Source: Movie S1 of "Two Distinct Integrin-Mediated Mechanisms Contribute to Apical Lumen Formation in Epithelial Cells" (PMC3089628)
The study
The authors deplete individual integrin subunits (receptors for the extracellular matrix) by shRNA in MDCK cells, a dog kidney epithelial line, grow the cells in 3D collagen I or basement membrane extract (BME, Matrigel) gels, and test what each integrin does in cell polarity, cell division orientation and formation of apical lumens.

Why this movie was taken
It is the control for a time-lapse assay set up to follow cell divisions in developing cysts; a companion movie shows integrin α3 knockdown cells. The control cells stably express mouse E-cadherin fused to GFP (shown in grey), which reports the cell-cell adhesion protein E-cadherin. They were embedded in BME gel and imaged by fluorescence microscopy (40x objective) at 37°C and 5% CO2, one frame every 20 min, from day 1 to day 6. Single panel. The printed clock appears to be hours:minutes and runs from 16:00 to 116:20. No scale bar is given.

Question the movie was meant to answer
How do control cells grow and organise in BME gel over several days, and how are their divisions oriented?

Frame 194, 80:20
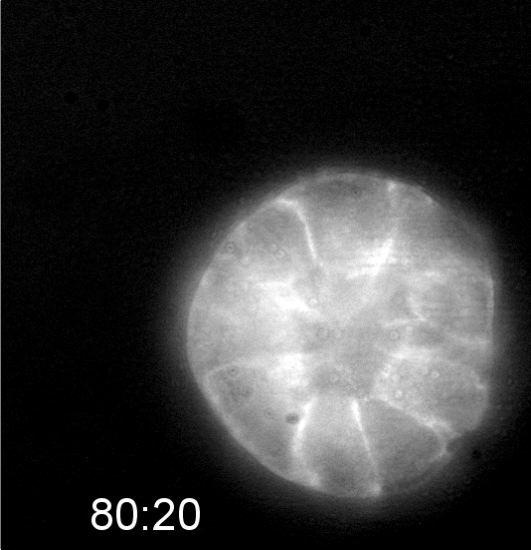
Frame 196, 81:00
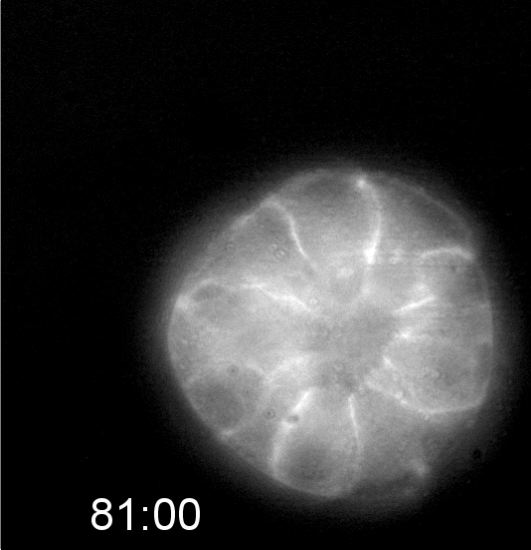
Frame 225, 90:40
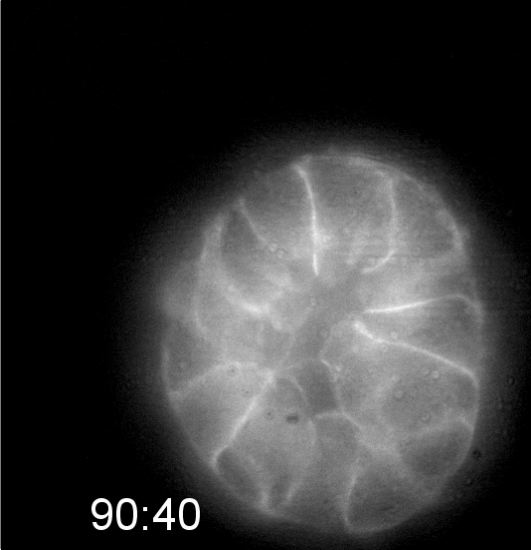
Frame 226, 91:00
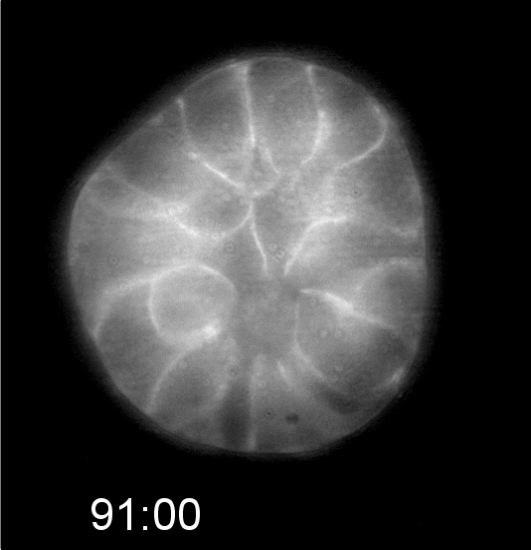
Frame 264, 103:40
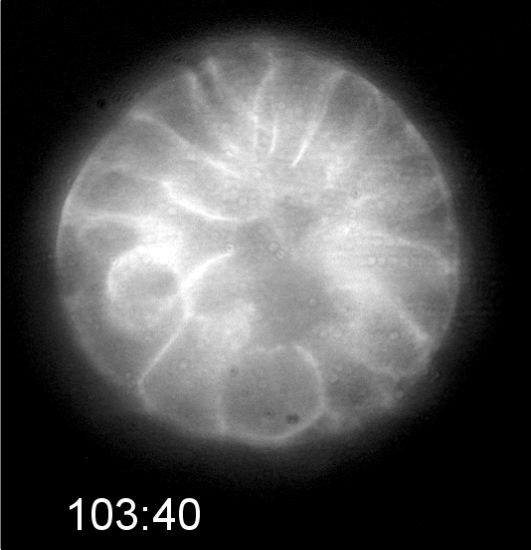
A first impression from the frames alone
A possible second lumen persists for many hours beside the main core and then merges with it. The frames show a small cadherin-poor pocket next to the core, hinted at where contacts converge at 84:40 and 87:40 and clear as a triangle at 91:00, 93:20 and 102:00. Cadherin-bearing contacts separate it from the core. By 107:40 the contacts are gone and one broader dim space remains. MDCK cysts are known to start or resolve extra lumens. That this is a lumen, and that two lumens joined when the intervening junctions were lost, is inference. If so, late core widening would come partly from coalescence and not only from fluid secretion.

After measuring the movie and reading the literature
Dim pocket beside lumen, no clear merger
In one growing hollow ball of kidney cells, one small dim pocket bordered by cell contacts lay beside the central cavity for about 14 hours, and because it seemed briefly open to that cavity halfway through and no merger was actually seen, it may be a side recess and not a second cavity that later fused.

What cannot be tested comes first: this is one widefield plane of one cyst, without an apical marker, so neither the identity of the pocket nor its separation in depth can be settled.

What is seen is one dim pocket beside the core of this control MDCK cyst, present in 43 of 43 frames from 91:00 to 105:00 and bordered by E-cadherin-GFP contacts that form a V. It is dimmer than the outlined neighbour cell in 7 of 7 frames measured and about as dim as the core, although it becomes 8-18% brighter than the core from frame 250, which counts against a simple lumen. The earlier hints at 84:40 and 87:40 could not be tied to it.

The claim that it was a sealed second lumen is uncertain. A barrier between pocket and core is measured in 36 of 43 frames. In the other seven, six of them at 241-248, the barrier is no higher than inside an open core, after correction for dust rings that lie on the V apex. The number of open frames ranges from 2 to 13 with the smoothing used, and only 241 and 242 are open at every setting. The same test missed one fully outlined cell. An opening seven to nine hours before the supposed merger is therefore suggested, not shown.

The merger itself is not seen. The left wall fades over 103:00-105:00, then the pocket site turns bright within 20 minutes, and the dim core spreads into it over the next two hours or so. The centre changes abruptly while the outer ring does not, which fits cells moving into or through the plane. Core area shows no isolated step, and its main rise is earlier, so the suggestion that coalescence widened the core has no support here.

I favour a recess of one irregular lumen at about 45%, with a separate lumen and a cell end at about 25% each. The left wall looks like a lateral junction, which speaks against a recess.

The source paper shows this movie only in Figure S4, before the pocket. Its fixed controls include a cyst in collagen with a side lumen behind a thin septum, and one or two main lumens count as normal. The companion movie has no comparable core. Junction-breaking lumen fusion in MDCK cysts has been filmed with an apical marker (PMC12238380), so the first reader's process is known. Only reversible opening would be new, and it is untested.

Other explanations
1. A separate second lumen that later coalesced, the first reader's view (about 25%). For: barrier in 36 of 43 frames; left-wall contrast fades from 1.15 to 1.06 over 262-268; one broader core afterwards; control cysts with a side lumen behind a thin septum exist in this paper (Figure S2C). Against: apparent opening at 241-248, about 7-9 h before; no breach seen; the site turns bright before becoming core; no isolated area jump. A missed thin septum at 241-248 would rescue it.
2. The narrow end or cross-section of a cell reaching the core from another depth (about 25%). For: junction-like walls on both sides at 226-233, a wedge pointing at the core, brighter than the core after 250. Against: dimmer than the outlined neighbour cell, poorly defined top edge, apex sometimes open. Widefield haze makes brightness a weak guide.
3. Focus change or cyst rotation as the sole cause (about 5%; probably contributes at the start and end). For: one widefield plane, NA 0.75; abrupt changes near 225/226, 244 and 269. Against: 43 frames of persistence, stable ring.
4. Dust (below 1% for the pocket itself). It does exaggerate closure of the V apex, but it is fixed while the pocket moves.

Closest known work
Nearest: PMC12238380 (opened; Lu et al., Nat Commun 2025). MDCK cysts with E-cadherin and podocalyxin markers form several lumens that fuse to one; neighbouring lumens fuse by breaking the junctions between them over 60 h, attributed mainly to luminal pressure. Same: cell type, E-cadherin-bearing septa, slow time scale. Different: two markers, lumens counted in 3D, controlled starting cell numbers, fusion seen. What is left as new: only a possible reversible opening of a side pocket, untested here.
PMC8460836 (opened for a coalescence word search only, no match; abstract): mechanism of irregular MDCK lumen shape, with inward-bowed apical faces discussed; fits a lobed lumen.
PMC8329733 (abstract only): hepatocyte apical bulkheads crossing the lumen, a partial septum in another cell type.
PMC6864101 (abstract only): zebrafish ducts remodel multiple nascent lumina to one.

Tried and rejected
A barrier measure on raw intensity was rejected because it found no wall around outlined cells (0 of 7 clearly above 1). A dust-corrected, locally normalised version with six controls was repeated with twelve controls, five smoothing settings and jittered end points, and the controls were checked by eye. In a check several of the six control points had been guessed from earlier sheets and not checked by eye, so a check replaces it. Closure of the V apex as seen by eye was rejected because of dust. Continuity back to 84:40 was rejected. Core area was a weak test. Texture at the upper left of the corrected images in a check is an artefact of the dust map, mostly outside the pocket.

